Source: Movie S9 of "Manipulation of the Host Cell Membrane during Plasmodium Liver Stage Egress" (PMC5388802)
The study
The authors infect host cells in culture with the rodent malaria parasite Plasmodium berghei and use live-cell time-lapse imaging with fluorescent reporters to study the host cell cytoskeleton and plasma membrane late in the liver stage, around the time parasites leave the host cell. In the liver, parasites travel to the blood inside host-cell-derived vesicles called merosomes.

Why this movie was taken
It follows infected cells in a nearly confluent, tissue-like culture, where infected cells have close neighbours. The cells are primary hepatocytes from a Lifeact-GFP mouse; green labels filamentous actin in the host cells. Red is mCherry, expressed by the parasites in their cytosol. No drug treatment is stated. Single panel, confocal microscopy. Imaging started 56 h after infection, with one frame every 10 min; the printed clock gives hours and minutes from the start of the movie and runs from 00:00 to 11:50. Scale bar 50 µm.

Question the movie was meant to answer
In a nearly confluent hepatocyte layer, what happens over time, if anything, to an infected cell, to the cells around it and to the space it occupies late in the liver stage?

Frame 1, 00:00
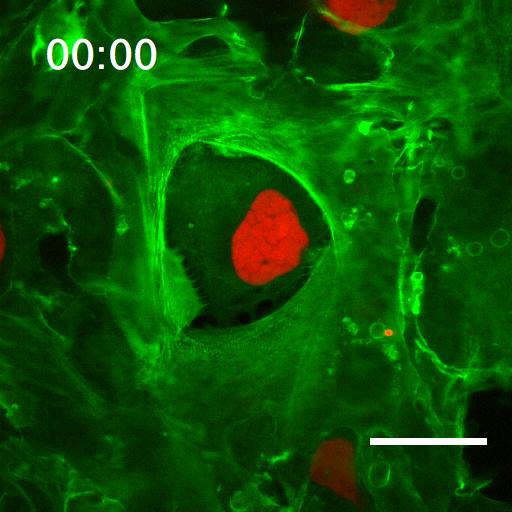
The culture is a layer of hepatocytes, several harbouring a P. berghei liver-stage parasite. Each parasite grows inside a parasitophorous vacuole and divides its nucleus many times before splitting into merozoites. In other work, the vacuole membrane then breaks down, parasites mix into host cytoplasm, and the dying cell detaches (PMC4364735) and buds merosomes. Hepatocyte F-actin normally supports the cortex, adhesion and junctions, so Lifeact-GFP can show whether the infected cell loses that support and whether its neighbours react or claim its space.

At 56 h, the central parasite is a single, sharply bounded mass about 30 by 40 µm, its mCherry crossed by fine dark clefts. That fits a late schizont, perhaps beginning to subdivide, still held in its vacuole; no mCherry has spread into the host cytoplasm. The host cell is still spread, roughly 70–80 µm across, but small cell-free gaps scallop its lower margin, so its hold there may already be weakening. Its Lifeact signal is less than half that of the cells bordering it. It may have lost filamentous actin, but a nearby part of the layer without visible mCherry is just as dim, so cell-to-cell differences in expression or focal plane could explain it.

Thick, curved actin bundles line much of its border, probably in the neighbours, resembling the tensed cables around epithelial gaps. One neighbour already pushes a broad, spiky-edged sheet over or under the infected cell, so encroachment may have begun while the parasite is still enclosed.

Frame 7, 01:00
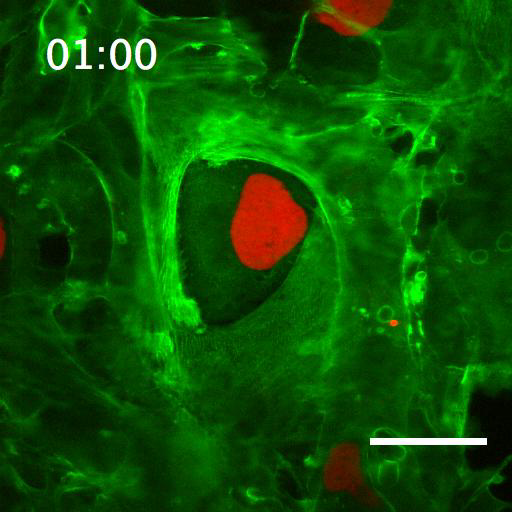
The neighbours are closing in on the infected hepatocyte while its parasite is still enclosed. The cell's exposed area shrinks by roughly a fifth, with most of the inward movement from one side. There, a neighbour spreads a thin, actin-rich sheet past its own curved cable until its edge reaches the parasite's flank. The cell-free gaps along the infected cell's lower margin enlarge to about 130 µm² by 00:20, then disappear by 01:00, so part of this advance may fill room the infected cell had given up. A cable left behind an advancing sheet suggests crawling by actin polymerisation more than purse-string tightening, although the thick bundles on the opposite and upper borders also move in by several micrometres and may be contracting. The infected cell could be shrinking or being overlapped; one optical plane cannot separate these.

The spiky sheet noted earlier did not keep advancing: it pulled back by about 00:40 into a compact, actin-dense clump, so individual protrusions are reversible.

The parasite keeps its size and sharp outline, so its vacuole probably remains intact. Its clefts fade gradually, perhaps because subdivision has become too fine to resolve, though a focus shift could contribute.

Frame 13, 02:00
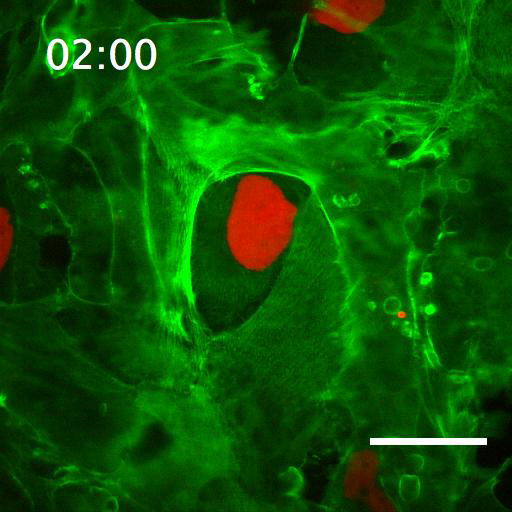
The neighbours keep encroaching on the infected hepatocyte at about the same pace as before: its exposed area falls by roughly another fifth, though its lower corner does not close. The broad actin-rich sheet advances about 5 µm along the parasite's flank. The cable behind it thins and frays, and its lower part shifts outward, favouring crawling over purse-string closure on this side. Opposite and above, the bundles sharpen into a smoother arch and move in 5–6 µm, consistent with actomyosin contraction, although myosin is unlabelled. The compact actin clump, briefly fringed with short spikes, stretches along the border and largely merges into the bundle, so that neighbour may be reorganising its edge rather than withdrawing.

The parasite narrows by a few micrometres and becomes indented where the sheet meets it, probably squeezed or partly overlapped. Its mCherry stays confined, with no sign of vacuole rupture.

Elsewhere, hepatocytes also extend into a cell-free gap, so some of this closure may be ordinary space-filling rather than a response to infection.

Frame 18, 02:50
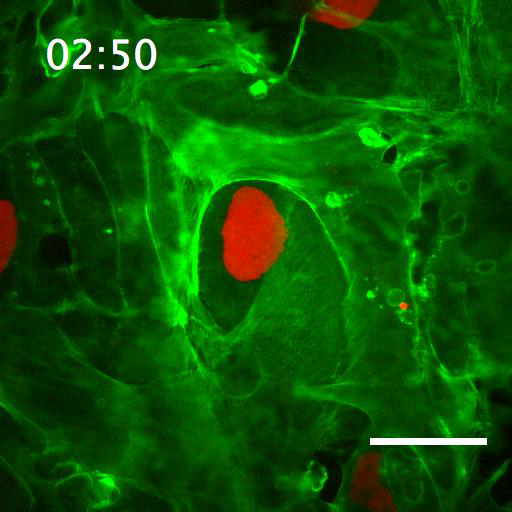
The neighbours keep closing over the infected hepatocyte, and at least one now overlaps the parasite instead of only pressing on it. Lifeact signal mixes with mCherry along the flank beside the broad sheet, and the notch noted there smooths out, so the earlier narrowing probably came partly from overlap. Whether the sheet lies above or below the parasite remains unclear.

The exposed area falls by nearly a third, the fastest loss so far. The sheet advances about 6 µm and fills the upper corner, probably by actin-driven crawling. The cable behind it, earlier frayed, sharpens again into one smooth arc with the upper arch, suggesting that tension has been restored. The arch and the opposite bundle move in 3–4 µm, while the parasite shifts about 5 µm away from the arch, perhaps pushed or carried with its host cell. Thin actin strands now cross the lower corner, where closure had lagged.

The mCherry remains compact, with no sign of vacuole rupture: encroachment still precedes any visible parasite release.

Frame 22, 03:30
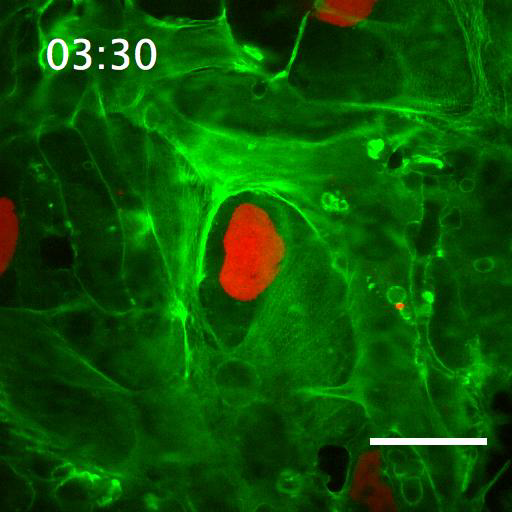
Closure over the infected hepatocyte nearly stalls as the exposed part of the cell shifts. The upper arch presses in 5–6 µm and the parasite moves 7–8 µm away from it, steadily, while the lower corner extends about 6 µm. Cells elsewhere barely move, so stage drift is unlikely. Exposed area changes little, so the strands seen at that corner have not sealed it. Contraction of the arch probably pushes the soft, actin-poor cell toward its least resisted side, though the neighbours could also be dragging it.

The actin network is redistributing: bundles thicken and converge at the arch's shoulder opposite the broad sheet, while the cable behind that sheet thins and becomes uneven, so its sharpening at 02:50 did not last. The sheet's lower edge hardly advances, yet its Lifeact signal overlaps a wider band of the parasite's flank.

The parasite becomes more bean-shaped, indented opposite the sheet, suggesting squeezing. Its mCherry stays confined, so the vacuole is probably still intact.

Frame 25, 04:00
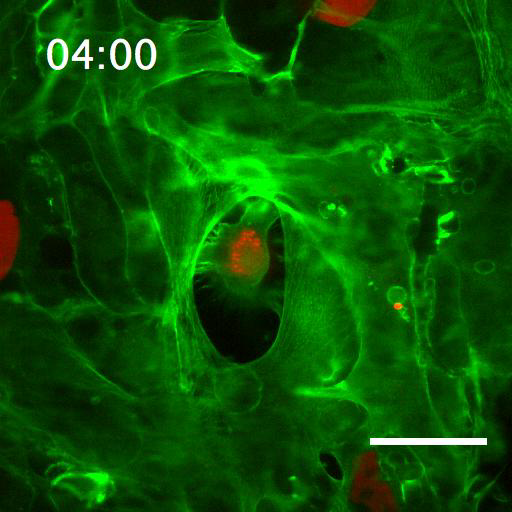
The infected hepatocyte is losing its hold on the layer and collapsing, fast compared with the hours of encroachment. Its parasite compacts first: between 03:30 and 03:50 its profile shrinks by about a fifth and its mCherry brightens, even as the neighbour's sheet uncovers its flank. The host is probably beginning to round up, though a rise through the focal plane could contribute. Small dark gaps reopen along the lower margin by 03:50. Within the next 10 minutes the body shrinks toward the upper arch, leaving an oval space about 40 by 70 µm, bare except for that body. Thin Lifeact-positive strands still tie it to the neighbour beside it and a thicker bridge to the arch, resembling retraction fibres left when most adhesions fail.

The neighbours have not closed the space. Their edges bowed outward into a taut oval that widened just before collapse, reversing some earlier encroachment, perhaps as the infected cell stopped pulling on them.

About three-quarters of the mCherry leaves the optical plane in that step, and the rest turns granular, as expected if formed merozoites are dispersing after vacuole rupture, which precedes detachment in other host cells (PMC4364735). However, the rounding cell may also have lifted out of the optical plane, so rupture is probable but unproven, and release into the culture is not visible.

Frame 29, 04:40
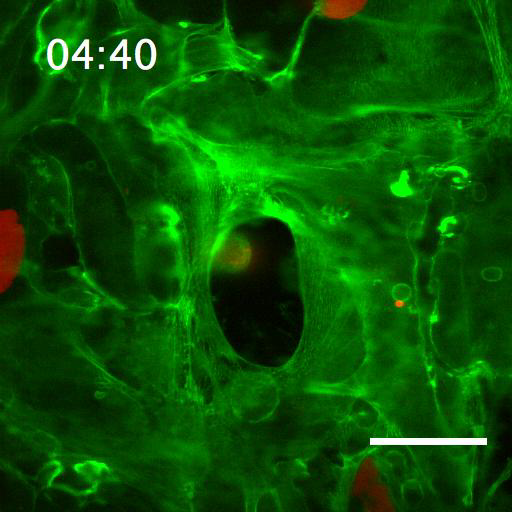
The infected hepatocyte completes its detachment, and the neighbours begin to close the space it left. Its bridge to the arch thins and disappears by 04:20, and the last side strands are lost soon after. The freed body rounds into a ball about 17 µm across beside the former sheet's edge. By 04:40 the ball is blurred and overlaps that edge, so it is probably lifting out of the optical plane. This also fits the falling mCherry, which briefly forms a bright granular clump, probably merozoites, before dimming. Neither merosome budding nor free parasites are visible.

The gap stays wide until about 04:20. Then the arch advances roughly 8 µm in 20 minutes, shortening the gap from about 73 to 65 µm, while its sides shift together and barely narrow it. Lifeact brightens at one shoulder of the arch, suggesting local actin assembly or contraction. Losing the tethers may have let the edge move, though the timing is only suggestive. Sparse Lifeact traces on the bare floor may be adhesion remnants.

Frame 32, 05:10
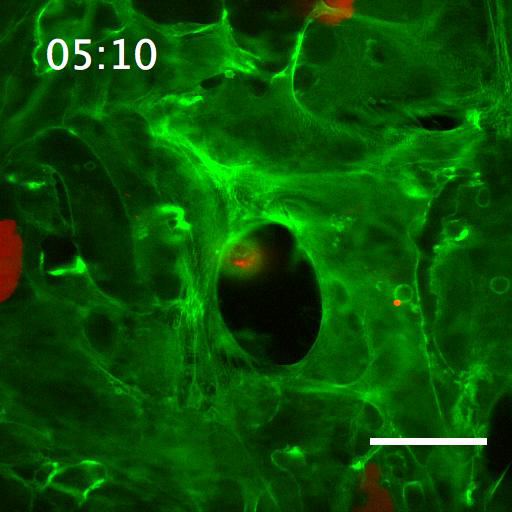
The neighbours stop closing the gap and instead reshape it, so the arch's advance at 04:20–04:40 was not yet sustained closure. The gap shortens from about 64 to 60 µm but widens from about 40 to 45 µm, leaving its area nearly unchanged. The neighbour opposite the freed cell pulls its edge back by about 8 µm, although landmarks deeper in that cell hardly move, while the facing edge and its actin bundles follow by about 3 µm. The rim is therefore probably under uneven tension. Actin at the arch's shoulder resolves into narrower, converging strands, and small slits open elsewhere in the layer, consistent with wider pulling. Blurred, short-lived Lifeact protrusions reach into the gap without advancing it.

The freed body shifts with the neighbour's edge, so it probably still sticks there rather than floating away. Its mCherry regains a bright granular core, so the earlier dimming was at least partly a focus effect rather than parasite loss. No merosome or parasite release is visible.

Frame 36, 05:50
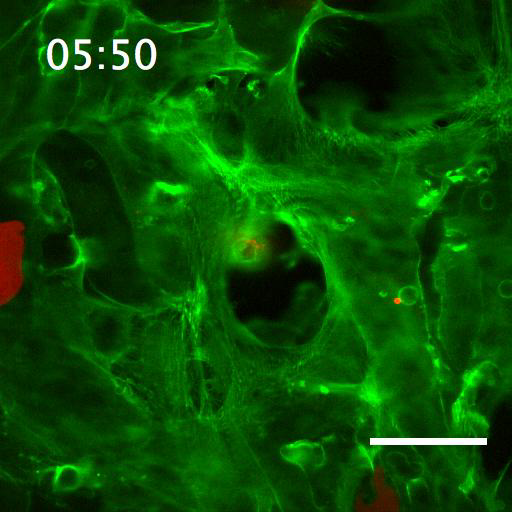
The neighbours resume closing the gap, now mainly from the end opposite the arch. That edge advances about 8 µm while the arch hardly moves, so the gap shortens from about 61 to 54 µm but narrows only slightly. Blurred Lifeact-positive protrusions grow inward from the lower rim after 05:20 and merge into a broad veil by 05:50. This fits lamellipodial crawling, perhaps above or below the focal plane. Their persistence contrasts with the short-lived protrusions noted before, though the veil has not sealed the space.

A second opening, roughly 45–50 µm across, appears beside the parasite at the layer's top edge. A thin cell sheet splits by 05:20 and retracts toward that parasite's corner, leaving actin fibres that converge there, while the parasite's mCherry fades to almost nothing between 05:10 and 05:50. This is probably a second infected hepatocyte collapsing, although its parasite lies partly outside the field.

The freed body moves about 5 µm toward the arch, showing a Lifeact ring with mCherry granules, and probably remains attached. The ring may be the host cell's own actin: in an isolated infected hepatocyte filmed in the same study, Lifeact condenses into a ring among the parasites after rounding. No parasite release is visible.

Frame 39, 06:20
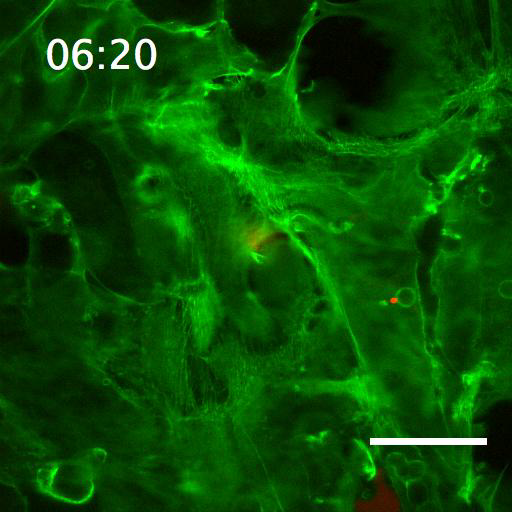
The neighbours now cover nearly all of the space left by the infected hepatocyte, more than two hours after it collapsed. The veil from the lower rim becomes a thin, continuous Lifeact-positive sheet that spreads toward the freed body. The bare floor shrinks steadily from about 43 µm wide to a small dark pocket under the arch by 06:20. The front moves at roughly 1 µm/min, while the bundle along the far side straightens but shifts only a few micrometres, and the lower rim's cable fades. Lamellipodial crawling, rather than purse-string contraction, therefore probably does most of the closure; a sealed junction is not visible.

The freed body stays beside the arch, its mCherry blurred, so the sheet may be passing beneath it. Short actin strands persist at its edge, and no parasite release is seen.

At the layer's far edge, another parasite's solid mCherry mass vanishes between 06:00 and 06:10, leaving a dark space. This host cell probably collapsed or detached just as abruptly, although most of it lies outside the field.

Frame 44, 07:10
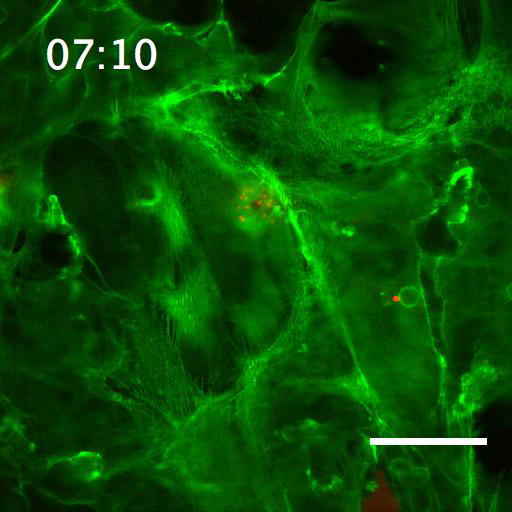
The neighbours finish covering the infected hepatocyte's former place and begin consolidating their contact. The last dark pocket under the arch fills by 06:40. A dotted Lifeact line below it then becomes a continuous curved bundle by 07:10, as expected if protrusions meet and assemble a junctional actin belt, though no junction protein is labelled. A narrow dark slit near the bundle's lower end widens, so the layer remains under uneven tension.

The freed body moves about 15 µm along the arch, two-thirds of it by 06:40, then more slowly. Its mCherry sharpens into a compact clump at 06:30, then separates into puncta across nearly 20 µm. These are probably merozoites or small groups spreading inside a flattening remnant. They stay clustered, so release is not shown; the remnant could lie on the neighbour or be engulfed by it.

The other openings are reclaimed too. The one at the layer's far edge, where a parasite's mCherry had vanished, shrinks to a small slit as bright Lifeact sheets fold in, and blurred mCherry reappears beside it by 07:00, perhaps another freed body. The second opening shrinks as a faint sheet spreads inward and its thick rim bundle loosens into a mesh, again favouring crawling over purse-string closure.

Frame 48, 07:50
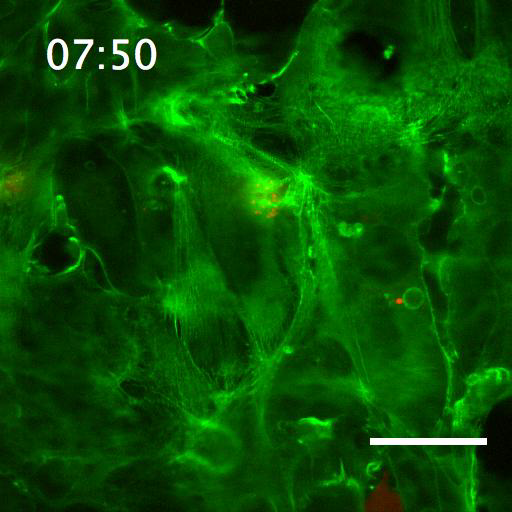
The neighbours keep the former site of the infected hepatocyte covered and remodel the actin at their contact, so the smooth curved bundle of 07:10 was not a finished junctional belt. Beside the freed remnant, the bundle draws up into a sharp corner, with strands radiating from a bright node; below it, the cable splits into strands with small slits between them, and the long straight cable beyond fades. Actomyosin is probably concentrating tension at a multicellular corner as older cables disassemble. Nearby, a thin border bundle breaks into clumps after 07:30 and a small hole widens to about 8 µm, so closing one gap has not relaxed the layer.

The remnant barely moves. Its mCherry puncta tighten, loosen and tighten again, so the spreading seen at 07:10 was not progressive dispersal; focus may contribute. More diffuse Lifeact surrounds them by 07:50, which could be neighbour actin enclosing the remnant, overlap, or the remnant's own condensed actin. No release is visible.

The far-edge gap closes by about 07:30, with the blurred mCherry body still at its border. The second opening shrinks to about 25 µm across as its rim bundle dissolves into mesh, again favouring crawling.

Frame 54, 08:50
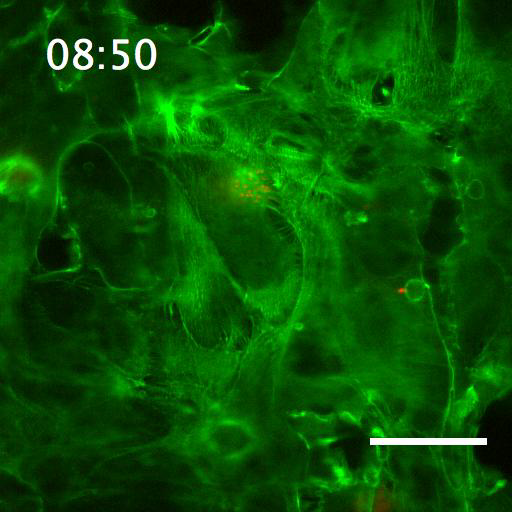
The neighbours keep the infected hepatocyte's former place covered and loosen their tension point, so the bright corner at 07:50 was another passing arrangement. Its node splits into strands from 08:10, and the actin spreads into a broader mesh. The bundle below becomes a smooth arc again, and its slits largely disappear. By 08:30 fine strands fringe its inner side. These could be adhesive, zipper-like contacts or retraction fibres; without a junction marker, a mature seal remains unproven.

The remnant shifts about 8 µm away from the old corner. Its mCherry puncta stay clustered while the surrounding Lifeact weakens, which gives no support to progressive enclosure. At the far edge, the other mCherry body is ringed by Lifeact about 15–20 µm across at 08:50 but not at 08:40, so it is probably a rounded body passing through the focal plane. No release is visible from either.

The second opening shrinks to a pocket roughly 10 µm wide, edged with actin mesh, while a slit elsewhere widens, so the layer is still redistributing tension.

At the lower edge, another parasite's solid mCherry dims and blurs after 08:30 as Lifeact clumps gather nearby and a small dark gap opens beside it. Its host may be starting to collapse, or lifting out of focus.

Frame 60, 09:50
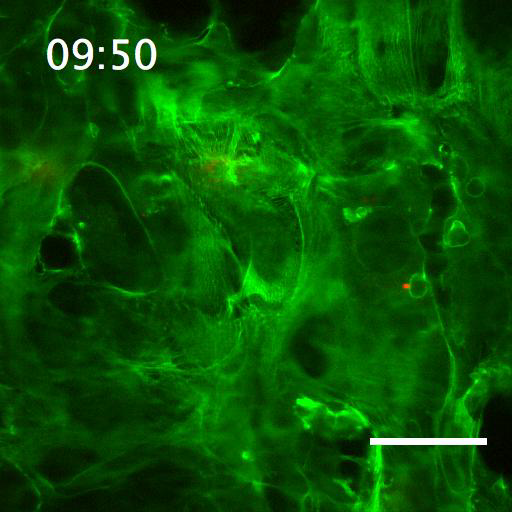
A neighbour now mounts a vigorous actin response beside the freed remnant, while the infected hepatocyte's former place stays covered. After 09:00 Lifeact builds into a bright ruffle-like edge against the remnant, then a sheet, which advances roughly 20 µm by 09:50. The remnant moves about 15 µm the same way, mostly between 09:10 and 09:30, so it is probably pushed or carried by the crawling sheet. Behind the sheet, a cable tightens toward a new bright corner by 09:40, then softens. The puncta stay clustered but blur and overlap Lifeact by 09:50; this could be engulfment or one cell passing over another, and release is not visible.

Actin also gathers at the covered site's lower end, where small slits reopen.

The second opening closes by about 09:20, its mesh replaced by continuous sheet. The lower-edge parasite's solid mCherry is gone by about 09:20, leaving a faint blur. Its place is not left bare: a thick Lifeact bundle builds up across it, while the small gap beside it persists. Host collapse followed by prompt take-over is now likelier, but loss of focus remains possible.

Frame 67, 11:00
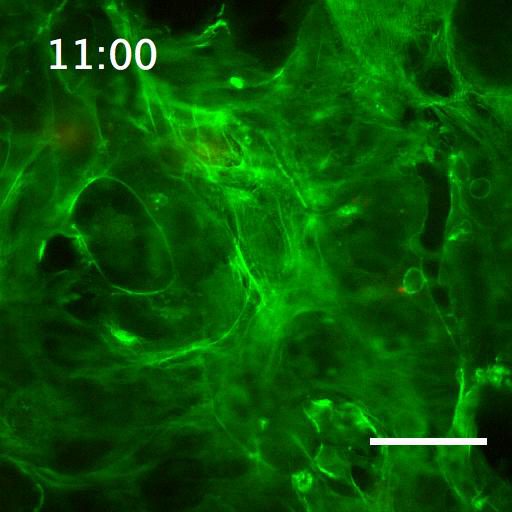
The neighbours keep the infected hepatocyte's former place covered and convert its bright lower corner into cable. The compact Lifeact triangle there lasts to 10:10, shrinks by 10:20, and by 10:40 is replaced by strands joining a long curved bundle. The older arc facing it breaks into several strands, so actomyosin is probably re-routing tension along new borders, still without proof of a mature seal.

The remnant is no longer pushed far: it drifts about 7 µm among radiating actin strands. Its mCherry blurs after 10:20, fitting engulfment or breakdown, but equally a body lying out of focus. No release is visible.

At the lower edge, actin mesh grows over much of the small gap beside the vanished parasite's former place, suggesting that the last open ground there is being reclaimed. Around an actin-poor cell that has shown no mCherry, a smooth Lifeact ring that was already partly formed becomes nearly continuous, so neither low Lifeact nor such cables are specific to infection. A slit elsewhere merges to nearly 40 µm long, showing that the layer remains under tension.

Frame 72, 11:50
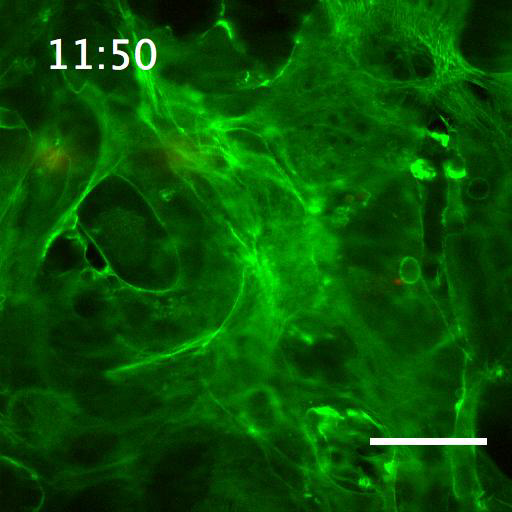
The neighbours still cover the infected hepatocyte's former place as the movie ends, and they keep rebuilding its actin. The long curved bundle consolidates from several strands into one smooth cable by 11:30–11:50, while beside the remnant the radiating strands draw together into bundles that run to a bright node. This fits actomyosin aligning along lines of tension, though junctional sealing remains unproven.

The remnant's mCherry shifts about 10 µm, mostly by 11:10, then stays as a diffuse haze. Its fate, whether engulfed, degraded or merely out of focus, is unresolved, and no merosome or free merozoite is visible.

The long slit elsewhere narrows slightly, and rounded Lifeact-rimmed protrusions and bright clumps come and go at its margins from 11:10. They resemble blebs regaining a cortex, which would suggest strong local contractility. A new slit opens beside the ringed, actin-poor cell by 11:40. The layer has therefore restored coverage after losing the infected cell, but not mechanical rest.

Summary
Late in the liver stage, an infected hepatocyte must hold its place in a layer of contractile, motile neighbours. At 00:00 the central host cell had weak Lifeact signal, a compact parasite and small cell-free gaps along its lower margin. Until about 03:00, neighbours encroached with an actin-rich sheet, probably by crawling, while thick bundles also moved inward, and the cell's exposed area more than halved; closure then stalled. The parasite compacted by about a fifth between 03:30 and 03:50, and by 04:00 the host cell had collapsed, opening a space about 40 by 70 µm. About three-quarters of the mCherry left the plane and the rest became granular, consistent with vacuole rupture and merozoite dispersal, although focus may contribute. The last tethers broke soon after 04:20, and the freed body rounded up but stayed beside the neighbours.

After unsteady reshaping, thin Lifeact-positive sheets spread across the space from about 05:20 and covered it by 06:40. Actin cables and bright nodes then formed and dissolved repeatedly until 11:50, so coverage returned before the layer reached mechanical rest. The freed body ended as a diffuse mCherry haze.

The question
The infected cell detaches abruptly, and its neighbours take over its space within about 2.7 hours. Encroachment before detachment is shown from 00:00 to 03:30, collapse by 04:00, the bare gap and advancing sheet at 05:50, and coverage at 07:50 that persists to 11:50. The movie answers this clearly for the central cell. The three other large parasites, all cut by the field edge, also lose their solid mCherry: at the top edge by 05:50 and the left edge at 06:10, each with an opening that later closes, and at the lower edge by about 09:20, where actin bundles fill the place. This supports repetition, but those cells are incompletely seen. How it happens is only partly answered: one optical plane cannot show whether neighbours push the cell out, undermine it or fill space as it weakens, and no junction marker proves a seal. Vacuole rupture, merosome formation and parasite release are not established.

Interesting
1. Neighbours advance while the parasite is still compact, so encroachment may precede vacuole rupture. In MDCK layers, neighbours extrude dying cells with basal lamellipodia and discontinuous actin cables (PMC7810754), which resembles this picture. But the infected cell already had gaps at its margin, and hepatocytes also enter cell-free gaps, so neighbours may only be filling room it gives up. The order is fairly certain, active expulsion is not. Test with a vacuole-membrane marker, z-stacks and ablation of neighbour cables, using uninfected cells as controls.

2. Final closure appears driven more by crawling sheets than by a contracting ring, because sheets cross the gap while the rim moves little and its cable fades. Confidence is moderate. Label myosin II and compare inhibition of Arp2/3 with inhibition of myosin.

3. Two mCherry remnants, the central one and one near the layer's left edge, persist as blurred patches (07:50, 11:50), at times inside a Lifeact ring. The ring could be neighbour actin engulfing them or the host cell's own condensed actin, as in an isolated infected hepatocyte from the same study. Persistence is fairly certain, fate unknown. Test with z-stacks, separately labelled neighbours, lysosome markers and infectivity of recovered remnants.

